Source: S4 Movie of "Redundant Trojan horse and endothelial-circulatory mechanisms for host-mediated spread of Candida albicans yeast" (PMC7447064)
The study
The authors inject fluorescent C. albicans into the yolk sac of transparent zebrafish larvae at about 32 h post fertilization, image fungi and host cells in the living animal, and test what phagocytes and blood flow contribute to yeast spread.

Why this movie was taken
To follow macrophages from the infection site to distant tissue. Larvae are Tg(mpeg1:GAL4)x(UAS:Kaede): macrophages carry Kaede, which is green until photoswitched to red. Macrophages near the infected yolk were photoswitched at 24 h post infection (hpi). The yeast are a yeast-locked strain (NRG1-overexpressing), probably the far-red iRFP version. The matching figure shows the tail. Confocal time-lapse, single panel, about 7 h from about 32 hpi according to the caption; 170 frames; frame interval not given. The colour key for this file is not stated: red is probably photoswitched macrophages, but which of green and magenta is yeast or unswitched Kaede is unsure. Scale of the file not given.

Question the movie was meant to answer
How do macrophages and yeast in the tail behave, and how does their association change, if at all, over time?

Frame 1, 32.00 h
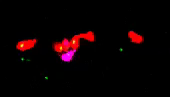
Macrophages that were near the infected yolk at 24 hpi carry photoswitched Kaede, a lasting record because the switch is irreversible (PMC9514637), so those seen here in the tail have probably travelled from the infection site. Macrophages crawl on actin-driven protrusions and engulf fungi into phagosomes, where *Candida* can survive. The yeast-locked strain does not readily form hyphae, which leaves dissemination to blood flow and host cells.

The two other signals can probably be assigned. In the companion movie of the same line (S3), the punctum signal marks free ovals, pairs and short chains, as budding yeast would, while the third signal fills macrophage cytoplasm around dark vacuoles. The puncta are therefore probably yeast and the third signal unswitched Kaede, although this file gives no key.

At 32 h, several photoswitched macrophages are present: two lie apart and a central group touches, one member reaching out a long, thick-ended process that suggests migration or probing. A macrophage with strong unswitched Kaede presses against this group, and one neighbour shows a weak mixture, as incomplete switching would give. Single probable yeast lie within three macrophage bodies and a few lie free, so the tail begins with very few fungi. Overlap in one frame cannot prove internalization.

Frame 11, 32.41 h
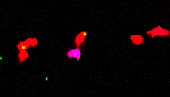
The macrophages break up their cluster within minutes and behave as independently crawling cells rather than a stable aggregate. By 32.12 h the central group has separated, with the weakly mixed, incompletely switched member stretched out and lying apart; it crawls past the outlying macrophage and is leaving the area by 32.29 h. By 32.41 h only one photoswitched macrophage remains beside the unswitched one, joined by a thin, tapering bridge. Others come and go around it, and a spiky one has newly appeared beyond the nearly stationary cell, which suggests steady traffic, though identities are uncertain between samples.

The unswitched macrophage moves from neighbour to neighbour, elongates, rounds up and extends a blunt protrusion that its Kaede fills evenly. That is how a cytoplasmic label in a motile cell should look, and no clear yeast is yet visible inside it.

The closest macrophage keeps its small punctum throughout as it changes shape, consistent with one internalized yeast. One free punctum hardly moves, so it is probably a yeast lodged in tissue. No uptake or release is evident.

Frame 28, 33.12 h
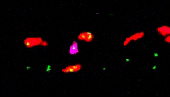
A photoswitched macrophage probably takes up yeast in the tail, the first good case here. A yeast-free cell leaves the outlying macrophage, reaches the unswitched one by 32.70 h, slides around it and pulls away by 32.99 h still empty. At 33.04 h it holds one spot with another at its edge; by 33.08 h both spots lie inside, the free one is gone, and they stay with it as it crawls. Such uptake within about five minutes fits phagocytosis, although yeast lying over the cell is not excluded.

The unswitched macrophage and the central one also keep reconnecting: the tapering bridge is gone by 32.54 h, but the unswitched cell reaches a thin arm back at 32.95 h and again at 33.04–33.08 h. Neither visibly passes on its Kaede. A small yeast spot appears inside the unswitched cell from 32.75 h, so it probably acquires cargo too.

The central macrophage goes from one obvious spot to several at 33.12 h after free yeast reach its edge, which could be uptake or overlap. Free yeast are still few, but one thin streak at 32.95 h suggests a particle moving fast, perhaps in blood flow.

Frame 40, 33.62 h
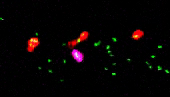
Yeast now arrive in numbers and lodge in the tail. At 33.20–33.24 h particles appear as parallel streaks while macrophages and older yeast stay sharp, so they were probably carried fast in blood flow during the scan. Free yeast rise from a handful to about twenty by 33.62 h, many then almost fixed.

Macrophages gain yeast at the same time. In the nearly stationary outlying macrophage the yeast signal roughly doubles, the other outlying one shows its first clear yeast at 33.24 h, and the spot inside the unswitched macrophage enlarges to about a quarter of its body. This fits uptake of newcomers, though yeast lying over a cell would add to it.

Contact is not always enough. At 33.16 h a ring-like yeast group lies beside the central macrophage, whose extra spots have gone, so its gain at 33.12 h was probably overlap. The group later moves away uneaten.

The recently fed macrophage spreads into a branched shape at 33.28 h beside a second cell. Both have gone from there at 33.33 h, when one yeast-bearing macrophage lies several cell lengths away; such a jump is faster than their earlier crawling and may mean flow carried it.

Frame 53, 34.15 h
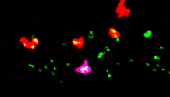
Phagocytes without Kaede also appear to collect yeast. A loose, shape-changing yeast group crawls at 33.99–34.03 h onto a short column of yeast lodged since about 33.3 h, then leaves as a compact cluster by 34.15 h with only part of the column left behind. Yeast are not motile, so this group is probably inside an unlabelled phagocyte, such as a neutrophil; in the companion movies neutrophils as well as macrophages carry yeast. A larger body, almost filled with yeast signal, arrives from 34.07 h and is probably another.

The unswitched macrophage makes another brief contact: it reaches a short protrusion to the central macrophage at 33.70 h, which spreads over it at 33.78 h, and by 33.86 h they have parted, each keeping its own Kaede and its own yeast. It then crawls off, branching by 34.15 h.

From 33.78 h the outlying macrophage migrates toward the centre. A yeast sits on its edge at 33.95 h and lies within its outline at 33.99 h, consistent with uptake. It then presses against another lodged yeast, which stays outside. A branched photoswitched macrophage without yeast enters by 34.11–34.15 h, so not every traveller carries cargo.

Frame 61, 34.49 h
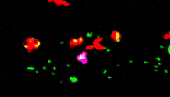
The tail remains a patrolled tissue, with newcomers crossing while yeast-bearing macrophages stay put. The yeast-free photoswitched macrophage opens into a ring, sends out a long process by 34.36 h, then draws its body along it toward the centre. At 34.49 h one arm touches a small lodged yeast, without clear uptake.

The large body packed with yeast signal crosses steadily, covering most of a macrophage diameter between frames about 2.5 min apart and changing shape as it goes, so it is probably a crawling, yeast-filled phagocyte that carries no Kaede. At 34.36 h it meets the smaller compact group, but two separate bodies are visible again at 34.40 h, so neither swallowed the other. By 34.44 h only one is seen, farther down, and the other has left the imaged volume or lies under it.

The unswitched macrophage reverses, stretches with a thin tail, passes close to the smaller body at 34.40 h and returns toward the photoswitched macrophages with its Kaede and yeast intact. Another macrophage keeps a lodged yeast at its edge throughout, so prolonged contact does not ensure uptake.

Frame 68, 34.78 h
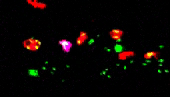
The tail's macrophages keep probing cells and yeast, but touching still rarely ends in uptake. The yeast-free photoswitched macrophage draws back from the lodged yeast it was touching, covers them with one end at 34.57–34.61 h, then crawls on, leaving yeast at the same spot by 34.65 h. That overlap probably was not engulfment. It next meets a second large, yeast-filled body that has entered; they part by 34.69 h and touch again at 34.78 h, and the macrophage gains no yeast.

The first large body migrates quickly and stops at 34.61 h exactly where an elongated yeast had lodged, then stays there. The yeast is no longer distinct, which would fit uptake by this probable unlabelled phagocyte, but the body's own yeast signal could hide it.

The unswitched macrophage presses against the central macrophage from about 34.65 to 34.73 h, then separates with its Kaede and its internal yeast intact; no transfer in either direction is visible. A yeast-bearing photoswitched macrophage appears abruptly at 34.78 h, so its cargo may predate arrival.

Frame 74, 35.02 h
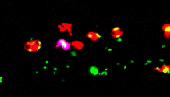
A yeast-packed, unlabelled phagocyte gives the clearest engulfment so far. The large body that stopped on the elongated lodged yeast leaves that spot by 34.98 h and is at the edge of view by 35.02 h; the spot is then empty, although the yeast had lain there undisturbed before the body came, while a neighbouring yeast stays. It therefore probably ate or carried off the yeast.

The yeast-free photoswitched macrophage patrols from cell to cell without visibly gaining cargo. It slides along the second large body, leaves after 34.90 h, presses so closely against the central macrophage at 34.98 h that their borders merge, then separates and meets the unswitched macrophage by 35.02 h. A second yeast-free, branched macrophage crawls toward the same place, perhaps attracted or simply passing.

Two other uptakes are possible. The central macrophage extends onto a free yeast at 34.90 h and still overlaps it at 35.02 h, although part sits at the cell edge. A macrophage farther along covers two long-lodged yeast and its own yeast signal broadens.

The second large body crawls, about one cell diameter per frame, to another row of lodged yeast. One shape-changing group moves as a unit toward the unswitched macrophage, supporting yeast inside an unlabelled cell.

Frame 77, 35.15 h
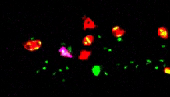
Phagocytes keep sampling cells and yeast, and most macrophage contacts still end without uptake. The yeast-free macrophage presses against the unswitched one until 35.07 h, parts from it, and overlaps the small shape-changing group at 35.11 h. By 35.15 h it has crawled on without yeast, and the group, or a similar one, lies beside the unswitched macrophage, which keeps its Kaede and its own yeast. The second yeast-free macrophage passes by without stopping there, weakening the idea of attraction.

Both uptakes that seemed possible at 35.02 h now look doubtful: the central macrophage leaves its yeast outside, and the macrophage farther along withdraws with yeast again visible where it had been.

Two new candidates appear. A different free yeast reaches the central macrophage's trailing end at 35.11 h, and one lies within its outline at 35.15 h. The large yeast-packed body spreads onto its row of lodged yeast at 35.07 h, then rounds up with only one left outside, consistent with a second engulfment by an unlabelled phagocyte, though its own signal could hide attached yeast.

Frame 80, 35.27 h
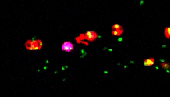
The macrophages briefly regroup around the central one, then loosen again. Both yeast-free cells converge on it: by 35.19 h the lower one has stretched up to it while the other reaches down a narrow process, and by 35.23 h the three are merged in outline. By 35.27 h only one branched, yeast-free remnant is distinct; the second has left or is hidden. The newcomers show no clear cargo gain. The central macrophage's two yeast spots move with it and none is left behind, supporting internal cargo.

The shape-changing group leaves the unswitched macrophage, touches a photoswitched one at 35.19 h, then moves on and spreads out uneaten. The unswitched macrophage rounds up, its Kaede and yeast intact.

The large yeast-packed phagocyte crawls off by 35.23 h and is gone at 35.27 h, probably out of the imaged depth. Of the row it had covered, only the one outside yeast remains, which makes engulfment there likely. A photoswitched macrophage already rich in yeast has moved in from the side and now covers a long-lodged yeast; overlap alone does not show engulfment.

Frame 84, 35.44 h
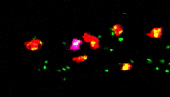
The photoswitched macrophages give several candidate meals. The branched, yeast-free cell leaves the central macrophage, stretches thinly past the unswitched one and contacts the shape-changing yeast group at 35.36 h. By 35.40 h the group is no longer separate and yeast signal lies within the macrophage, which then pulls away with it by 35.44 h. Moving together favours engulfment, perhaps of a yeast-bearing unlabelled cell, though one cell overlying the other remains possible.

The central outline splits at 35.40 h into a yeast-free body and a yeast-bearing one, so the second visitor had been hidden rather than gone; it gained no visible yeast, and the two touch again by 35.44 h. The unswitched macrophage moves toward them with its Kaede intact.

The cargo-rich macrophage crawls off quickly by 35.31 h, leaving the lodged yeast it had covered, so that overlap was not uptake. It now sits on another yeast that had been lodged since about 34.78 h. A new yeast group lodges against the upper macrophage, partly outside.

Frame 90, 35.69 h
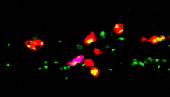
One likely meal fails and another holds. The lower macrophage meets the unswitched one at 35.48 h with the yeast group at its edge; by 35.52 h the group lies outside and both neighbouring photoswitched macrophages lack yeast. They had probably only overlapped, although release after brief uptake is possible. The group then opens into a ring and drifts off, fitting yeast carried inside a motile unlabelled cell.

The cargo-rich macrophage, by contrast, uncovers its second site from 35.52 h, and the yeast lodged there since about 34.78 h is gone. It then crawls on toward the centre, leaving a nearby yeast behind. This favours engulfment, and shows that the same cell can pass over one yeast and take another.

The unswitched macrophage exchanges partners without visible transfer. One photoswitched macrophage stretches from it to the central macrophage at 35.56 h and detaches by 35.60 h; another presses against it at 35.64 h and is distinct by 35.69 h. The unswitched cell elongates with its yeast toward the tapered end, so cargo probably shifts as it crawls.

The group lodged against the upper macrophage leaves uneaten, but the single yeast below that cell stays lodged.

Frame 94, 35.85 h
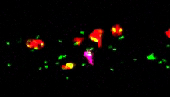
An unlabelled phagocyte probably sweeps up lodged yeast while the macrophages continue brief, exploratory contacts. A group spreads across a row of lodged yeast beyond the central cells at 35.69 h; by 35.73 h a compact, yeast-filled body lies there, and by 35.77 h it has moved and a yeast cluster that had been fixed since about 34.9 h is gone.

The unswitched macrophage again keeps its own signals. A photoswitched cell climbs over it at 35.73 h; by 35.77 h the cells form a chain up to the central macrophage, and at 35.81 h photoswitched edges show on both sides of it, so a macrophage probably slid across rather than fused. Its yeast now lie at the broad end, so they shift with no fixed preference for the tapered end.

A yeast group beside the central macrophage overlaps it at 35.73 h and one appears on its far side by 35.77 h, favouring passage over uptake. The central cell's long process at 35.85 h may be the other yeast-free macrophage pressed against it. The cargo-rich macrophage crawls beneath them, its thin front leading and its load behind, and covers another lodged yeast that is exposed again afterward.

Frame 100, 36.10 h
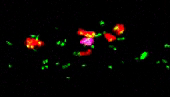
The unswitched macrophage makes its closest contact yet with the central macrophage, and they still part with each keeping its own Kaede. By 35.98 h it has stretched across the small macrophage while touching the central one. The small cell pulls away by 36.02 h without unswitched Kaede or yeast, and the unswitched cell then rounds up over the central macrophage at 36.06 h, trailing a faint tail. By 36.10 h they lie side by side, so the overlap was probably stacking in depth. Its yeast now look more dispersed, fitting cargo rearranged by crawling.

The flattened central macrophage shows a larger area of yeast signal at 36.10 h than at 35.98 h, but a yeast group touches its end and the unswitched cell's own yeast lie alongside, so uptake, overlap and transfer cannot be told apart.

The central outline resolves into two cells at 35.89 h, supporting a pressed-on partner. That partner shows only a faint yeast spot as it moves off toward the upper macrophage. The cargo-rich macrophage vanishes by 35.89 h, leaving the tissue or imaged depth; an elongated punctum remains where it sat. Yeast groups touch the unswitched cell, then the small macrophage, and stay outside.

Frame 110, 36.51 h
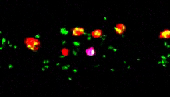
Two photoswitched macrophages now gain yeast that they keep. The central cell's former partner reaches a yeast that had sat untouched against the upper macrophage for about two hours. By 36.18 h that yeast is gone, and by 36.22 h yeast signal covers about a third of the partner instead of about 5%, staying with it as it crawls back toward the centre. Engulfment is likely, and the yeast was edible all along, so uptake depends on which macrophage meets it.

The central macrophage is met by a yeast group at 36.31 h and its yeast signal then peaks; after a similar group lies outside at 36.47–36.51 h it still carries nearly twice its 35.98 h load. It probably kept some, with overlap adding to the peak.

The cluster comes apart. The unswitched macrophage is stacked with the central and small macrophages at 36.18 h, slips out by 36.22 h, stretches into a column at 36.39 h and rounds up alone by 36.51 h with its Kaede and yeast. When it dims, switched Kaede shows through, so it was probably only partly switched and may share the others' origin. A cargo-bearing macrophage enters at the edge of view from about 36.4 h.

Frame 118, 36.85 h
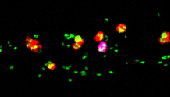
The small macrophage goes from empty to loaded in about 20 minutes, the clearest feeding sequence here. It has no yeast signal at 36.51 h, when it touches a free yeast. By 36.56 h that yeast sits within its edge; by 36.64 h it has covered a second, long-lodged yeast, yeast signal fills about a third of the cell, and that site stays empty after it crawls on. At 36.72–36.80 h it reaches a lodged group and its signal rises again to about two thirds, perhaps from further meals, though some of the group still overlaps or surrounds it at 36.85 h. The step-by-step gain, matched by disappearing yeast, fits phagocytosis rather than new Kaede.

The central macrophage stretches onto a bright yeast at 36.56 h and its internal signal then expands. By 36.85 h it has two lobes, one dominated by yeast signal. That could be concentrated cargo or a yeast-bearing cell stacked on it, since the neighbouring group now touches it.

The unswitched macrophage elongates, crawls up to the next macrophage and rounds against it by 36.85 h. Yeast now cover about half of its body, so its own load is also growing; both cells keep their own Kaede.

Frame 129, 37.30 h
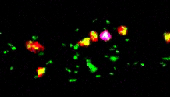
The two-lobed central macrophage now looks like one cell carrying concentrated yeast. The group touching it moves off by 36.93 h and is gone from the area by 37.14 h, yet the strong yeast signal stays with the macrophage as it compacts and crawls toward the unswitched cell, trailing a photoswitched tail. This favours real uptake over a yeast-bearing cell stacked on it. The small macrophage likewise keeps about two thirds of its area yeast-positive while crawling away, supporting its earlier meals, although part of the lodged group remains behind.

The unswitched macrophage elongates along its neighbour, overlaps it at 37.05 h, then parts and rounds up by 37.30 h, each cell keeping its own Kaede. At 37.14 h that neighbour curves around a yeast group much like a phagocytic cup, but similar material lies outside by 37.22 h, so the group probably slipped past.

Lodged yeast at the lower margin have become a short pair or rod by 37.01 h after a newcomer lodged beside them, so arrival adds to the local yeast. A large yeast-filled body appears by 37.30 h, probably another unlabelled phagocyte.

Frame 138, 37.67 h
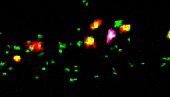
The yeast-bearing macrophages separate and keep their loads, which strengthens the case for internal cargo. The cell with concentrated yeast and its neighbour press together until 37.47 h. The neighbour then stretches and crawls off, its yeast signal travelling with it. The small macrophage also migrates quickly with its load, leaving a yeast at its old site.

A large yeast-filled body, perhaps the one seen at 37.30 h, reaches the cargo-rich macrophage and touches it as a compact oval at 37.47 h. By 37.51 h the oval is gone, a bigger yeast-filled body has appeared lower in the tail, and the macrophage has not grown, so departure is more likely than engulfment, although the jump is long for one frame. The macrophage's cargo curves at 37.63 h and is compact again by 37.67 h, which is rearrangement.

The unswitched macrophage elongates from 37.55 h, briefly approaches the macrophage on its other side and a second shape-changing body, then draws back with a tapered tail. Its Kaede stays its own. The second body, probably another yeast-bearing unlabelled phagocyte, stays pressed against that macrophage, uneaten.

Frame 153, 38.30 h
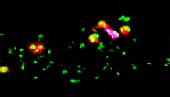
The unswitched macrophage keeps switching partners while the macrophages around it hold their own yeast. It rounds up from 37.67 h, presses against the macrophage on one side at 38.09 h, parts by 38.21 h, then stretches by 38.25–38.30 h to touch the upper macrophage, which has spread toward it. Neither partner visibly gains its unswitched Kaede. Yeast now cover more than half of its body, well above the early hours, so it has accumulated cargo between contacts; no single meal is clear.

At 38.09 h its mixed interior is confined to one end, next to that macrophage. This could be overlap, or yeast shifting within a crawling cell; the yeast stay with it after they part.

The shape-changing body overlaps its macrophage at 37.80 h but separates by 37.88 h, then alternates between compact and drawn-out shapes. It was therefore not engulfed and is probably a motile, yeast-bearing phagocyte without Kaede.

Yeast groups press on the lower central macrophage. A yeast-rich lobe at its edge at 38.30 h could be uptake or overlap. The small macrophage crawls out of the tissue in view with its load, about two thirds of its area, supporting internal cargo.

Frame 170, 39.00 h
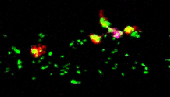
The unswitched macrophage is now heavily loaded and still moves between photoswitched macrophages. It lets go of the upper macrophage by 38.34 h, rounds up, presses against the macrophage on its other side at 38.67–38.79 h, and at 39.00 h bridges the gap between the two with a branched body. Yeast cover about three quarters of it, compact at 38.75 h and partly in the arm toward the upper macrophage at the end, though a yeast group there could add to that. Neither partner gains its unswitched Kaede, so the cells did not mix cytoplasm; passage of single yeast cannot be excluded.

The shape-changing body crawls in between them and presses on the upper macrophage from 38.54 h. That macrophage's yeast signal rises and falls while bodies overlap it, then dominates the cell at 39.00 h, trailed by a photoswitched tail. Uptake is possible; elsewhere neutrophils can hand fungal conidia to macrophages through such contacts (PMC6746390). But similar bodies lie above it at 38.75 h and beside the other macrophage at 39.00 h, so overlap or passage is equally plausible.

Streaked particles at 38.42–38.54 h were probably moving fast, perhaps in blood flow, while the farther macrophage holds its ground with a larger yeast load than it had in the first hour.

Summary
Macrophages patrol the tail by crawling, touching and parting while yeast reach it and macrophage loads grow. Photoswitched Kaede marks cells that were near the infected yolk at 24 hpi, so they have probably travelled. The puncta are probably yeast: in the companion movie of the same line (S3) this signal forms free ovals, pairs and short chains. The third signal evenly fills one crawling, branching cell and is probably unswitched Kaede, so that cell is an unswitched or partly switched macrophage.

Free yeast rise from about 3 to about 20 between 33.0 and 33.6 h, with streaks suggesting delivery by blood flow, and to about 43 in the last half hour. Yeast signal covers about 4% of photoswitched macrophage area in the first half hour and about 65% in the last. In the unswitched macrophage it covers about 2% in the first hour and 67% in the last. Large moving bodies full of yeast but without Kaede are probably other phagocytes, perhaps neutrophils.

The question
Association increases. Most contacts end without uptake, and some apparent meals were overlap (35.40–35.52 h). But several macrophages gained yeast and kept it: one at 33.04–33.08 h, a cargo-rich cell at 35.31–35.56 h, one at 36.14–36.22 h, and the small macrophage, from empty to about two thirds yeast-positive between 36.51 and 36.80 h, still loaded at 38.25 h. In the last two, lodged yeast disappeared as the cell gained signal. I saw no clear release, macrophage-to-macrophage transfer or lysis; small transfers could be missed.

A brightening display does not explain this, because some lodged yeast kept steady signal for more than two hours. New Kaede is unlikely: the gain is spotty and stepwise, and photoswitched cells gained no even unswitched signal. The key is inferred, depth overlap and identity swaps remain, and growth inside macrophages could add to the gain. Arrival from the yolk is inferred from photoswitching. Much of the loading happens in the tail, so carriage from the yolk is not shown for most of these yeast.

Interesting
1. Contact does not predict uptake. One yeast sat against the upper macrophage for about two hours, then vanished when another macrophage reached it (36.18 h). That it was taken is likely; why the first cell ignored it is unknown. The first may have been touching it only in projection, or differ in activation. Fast z-stacks would test the first idea, and a *tnfα* reporter with tracked encounters the second.

2. Yeast-packed bodies without Kaede crawl about one cell diameter per frame and clear lodged yeast: an elongated yeast is gone when one leaves at 34.98 h, and a row is mostly gone by 35.27 h. I am fairly sure that these are phagocytes and unsure that they are neutrophils. A neutrophil reporter would decide. Neutrophils elsewhere pass conidia to macrophages (PMC6746390), so the contacts at 38.5–39.0 h deserve that test.

3. Arrival, engulfment and growth may all raise macrophage load. Many lodged yeast barely change in signal, while one lodged clump roughly doubles between 38.0 and 38.7 h, by budding or new arrivals. Blocking blood flow after 33.6 h would remove arrival, and a dilution dye on the yeast would separate uptake from replication.

